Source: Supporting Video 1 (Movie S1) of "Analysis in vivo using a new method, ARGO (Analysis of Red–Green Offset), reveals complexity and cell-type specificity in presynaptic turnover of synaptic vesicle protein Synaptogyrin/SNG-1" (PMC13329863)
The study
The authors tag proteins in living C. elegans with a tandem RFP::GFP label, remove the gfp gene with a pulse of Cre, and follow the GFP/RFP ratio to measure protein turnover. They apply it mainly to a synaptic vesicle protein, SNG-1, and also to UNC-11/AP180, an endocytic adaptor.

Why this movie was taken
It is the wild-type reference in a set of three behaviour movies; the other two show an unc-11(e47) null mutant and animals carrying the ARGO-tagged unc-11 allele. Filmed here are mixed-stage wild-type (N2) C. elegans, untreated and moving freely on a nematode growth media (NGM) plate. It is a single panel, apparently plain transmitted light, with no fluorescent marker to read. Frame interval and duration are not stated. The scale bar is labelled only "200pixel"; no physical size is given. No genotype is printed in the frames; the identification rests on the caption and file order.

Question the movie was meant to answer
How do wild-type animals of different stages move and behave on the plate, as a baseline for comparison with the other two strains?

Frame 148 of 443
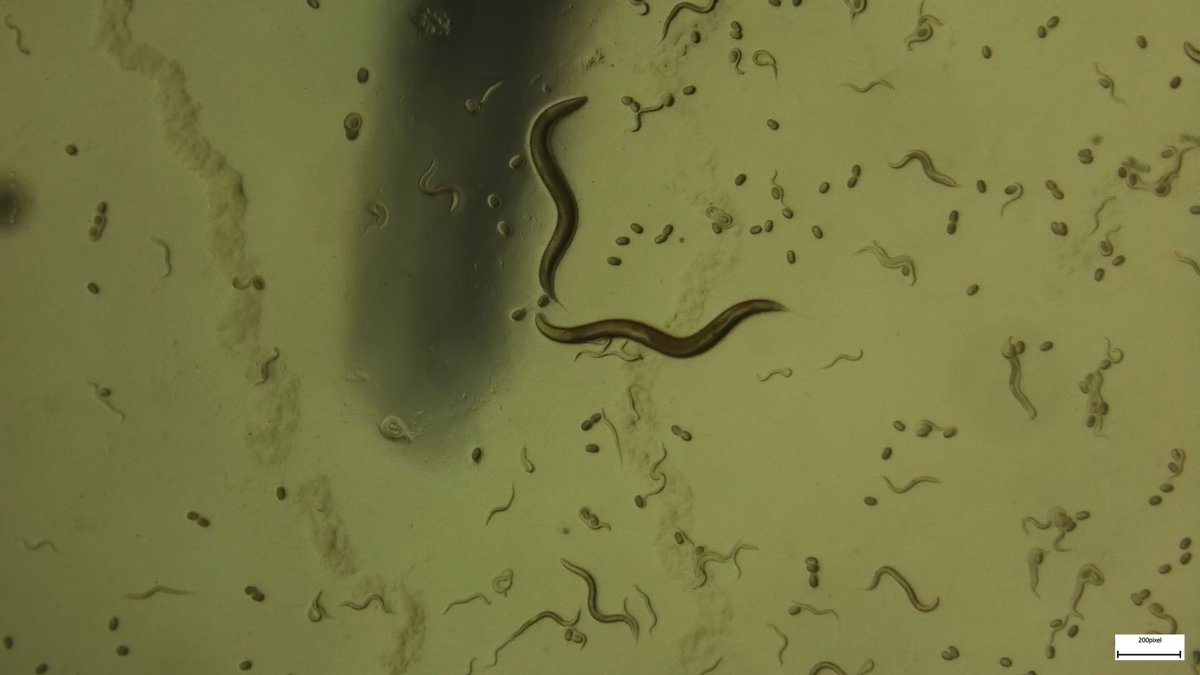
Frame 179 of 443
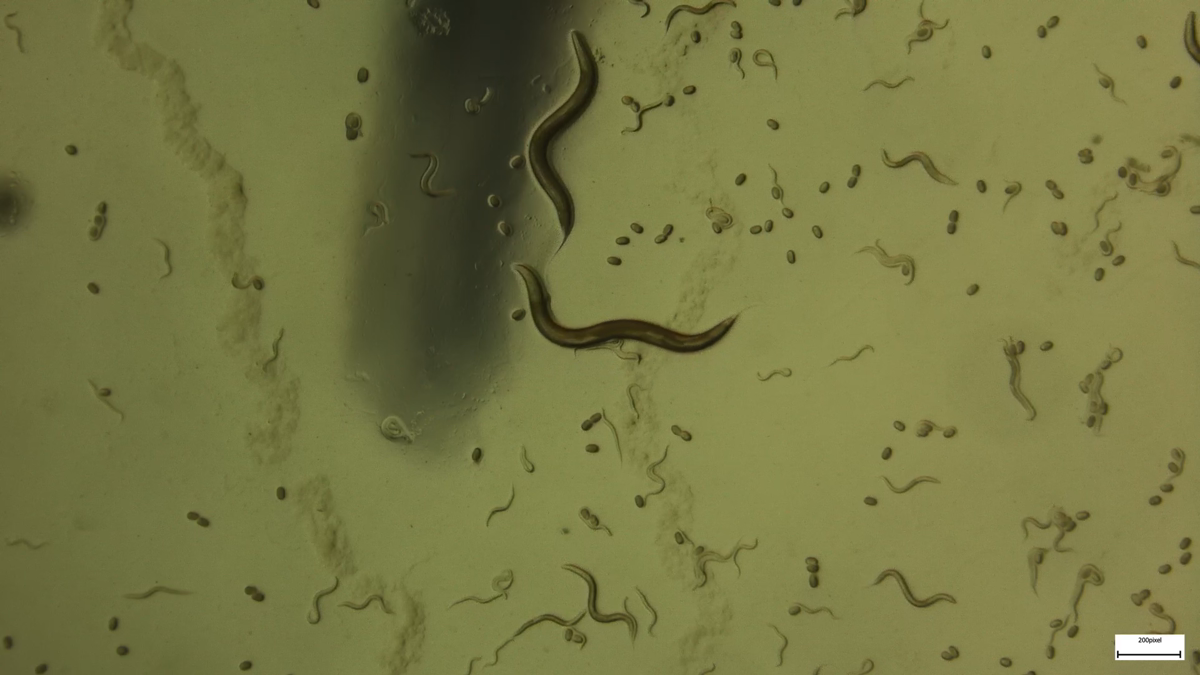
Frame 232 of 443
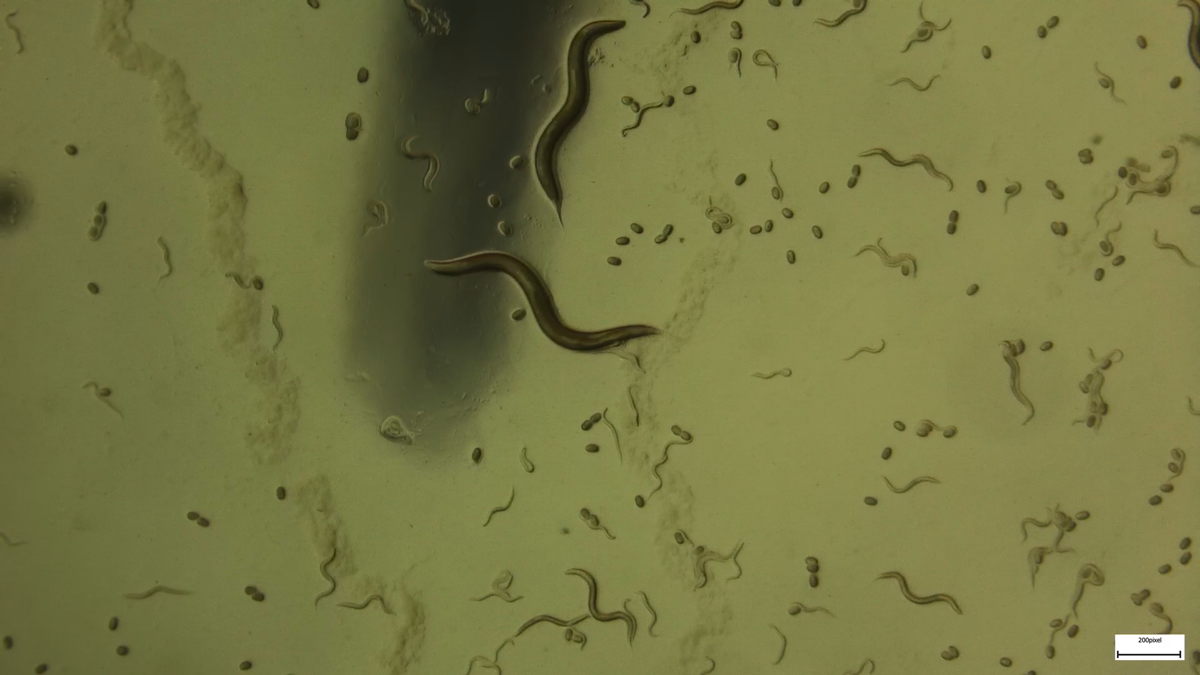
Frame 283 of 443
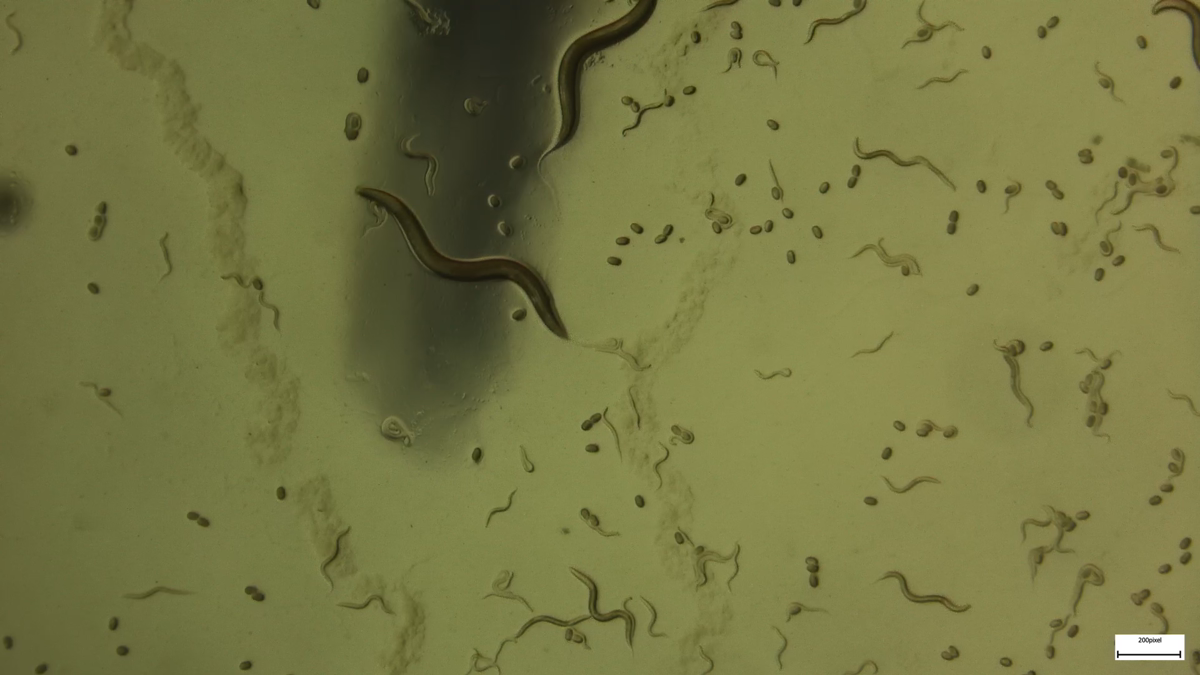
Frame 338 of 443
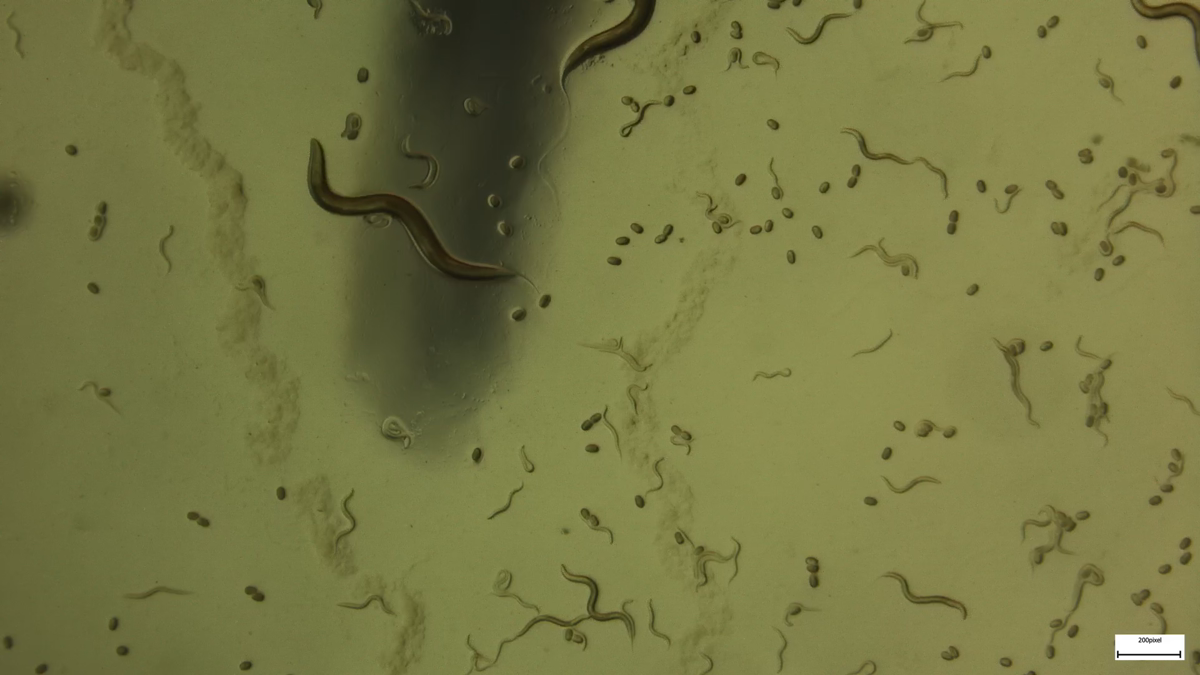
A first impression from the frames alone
The bends that change this worm's course appear to be on its ventral side. The notes say the eggs emerged on the inner side of a bend but do not use this to assign dorsal and ventral. The vulva is ventral (established), and the egg mass shows as a bump on the flank facing the side the other adult left by (392-394). The worm keeps heading broadly the same way and never rolls visibly. The long bend at the encounter (about 148-190) and the deep head swings at about 253-278 and 329-354 all go toward that same flank, while the counter-bends look shallower. The roughly 40 degree course change could therefore be a repeated ventral bias rather than a single reaction to touch. In other work, steep C. elegans turns are ventrally biased; that it applies here, without a reversal first, is inference.

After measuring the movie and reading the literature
Worm changes course by nearly missing one bend
In the one head-on encounter measured, a crawling worm veered about 40 degrees toward its belly side, mainly because one back-side bend was about a quarter of its usual size and not because it kept favouring belly-side bends; whether the contact caused this is untested.

The test that would settle cause, many collisions in worms of known vulval side, could not be run: this is one worm and one encounter.

A worm crawling on its side steers by alternating belly-side (ventral) and back-side (dorsal) bends. The first reader proposed that the right-hand adult, after meeting another, changed course by repeatedly favouring ventral bends.

The belly side can be identified. An egg mass is absent at frame 379 and present at 380, on the flank to the right of the heading; the vulva is ventral (established). No roll is visible, though none is strictly excluded. The course shifts toward that side, from 190° to about 149°. So the geometry is right.

The explanation is not. I traced the midline through all 443 frames with the adults separated and multiplied signed curvature by forward advance to get the turn per half-bend. At the neck, ventral half-bends give 59-66° throughout; complete dorsal ones give 56, 14, 65, 53 and 71°. Taken as dorsal-ventral pairs, 1 of 5 neck cycles has a large net turn, +51°; the others net -12 to +6°. After frame 199 mean anterior curvature is slightly dorsal. Ventral bends are deeper in front, but that predates contact.

The weak dorsal half-bend (frames 123-143) travels down the body, netting +40 to +49° at three further positions, and a second segmentation finds it in the mid-body and rear after the worms had parted. It forms as the nose meets and slides along the other adult, about 111-130, when speed is lowest. That net turn is enough to account for the 41° change. The long bend at 148-190 follows after the other worm has cleared.

Several measurements count against contact as the cause. Speed also falls, less far, at about 231-241, 301 and 321. One of the two tagged adults I tracked has two weak half-bends with almost no course change, though its outline was faulty for one of them. The other adults' courses range over 14-23°. I therefore give contact about even odds, and cannot separate blocking from a touch response.

The paper describes this movie only as smooth, sinusoidal movement. Figure 6 and a word search of the supplement show no locomotion measurement; Figures 1-5 and 7 concern other experiments and were not opened. The nearest paper read is on curving at acid borders (PMC4653917). Known ventral biases concern deep turns and touch escapes with backing. What is left as new is a description of one event, and forward steering by unequal bends is ordinary.

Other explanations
1. Repeated ventral bias after contact (the first reader's reading). For: course goes to the vulval side; anterior ventral peaks are deeper. Against: deeper before contact too; after the contact cycle the neck cycles net 0, +6 and -12°; mean anterior curvature after frame 199 is slightly dorsal. About 8%.
2. A relative of the touch-evoked ventral turn (backing, suppressed head movement, deep ventral bend; PMC3614513). For: slowing and weak head bend at contact. Against: no reversal in 10-frame means; the ventral bend is normal in turn. About 10%; not separable here from mechanical blocking.
3. Ordinary variation that coincided with contact. For: adult b has weak half-bends, untracked adults were not tested, other adults range 14-23°. Against: timing, and the only large net cycle of 5 at the neck. About 40% as the origin of the weak bend.
4. Following the other worm or sliding round an obstacle. For: the next bend goes to the side the other worm left by. Against: during contact the nose first went the opposite way. Not testable with 1 encounter.
5. Tracking artefact. For: the first segmentation failed at the neck at about 90-135. Against: the weak wave appears in both segmentations in the mid-body and rear after the worms parted. Under 5%.

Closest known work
Nearest: PMC4653917 (opened): worms meeting an acid border choose reversal or gradual curving by the angle of encounter. Same: course change without reversal on meeting something. Differs: chemical border; bends are not resolved singly in the passages read.
PMC5030097 (opened): deep omega and delta turns are ventrally biased; some escapes use a shallow dorsal bend. Differs: deep coils.
PMC3614513 (opened): touch gives backing, suppressed head movement, then a deep ventral turn. Differs: no reversal here.
PMC8560089 (opened): brief head-muscle inhibition shifts undulation phase. Same: one perturbed head half-cycle. Differs: passages read do not report course change.
PMC5142809 (opened): vulval activity is phased with body bends; fits the egg appearing in a vulval-side bend.
PMC6010301 (opened, no match to my words).
Left as new: only the description, in 1 event, of a single weak half-bend at a collision accounting for the course change. My searches covered titles and abstracts only.

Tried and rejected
First segmentation merged the two adults at about 90-135 and made false neck curvature; replaced by watershed-separated tracking after one attempt that gave no output. Running-course figures in a check for the right-hand wild-type and tagged animals have unwrapping errors and were discarded for a check. A post-contact ventral excess in integrated turn was looked for and not found. Deeper anterior ventral peaks were rejected as the cause because they predate contact and are offset by longer dorsal bends.

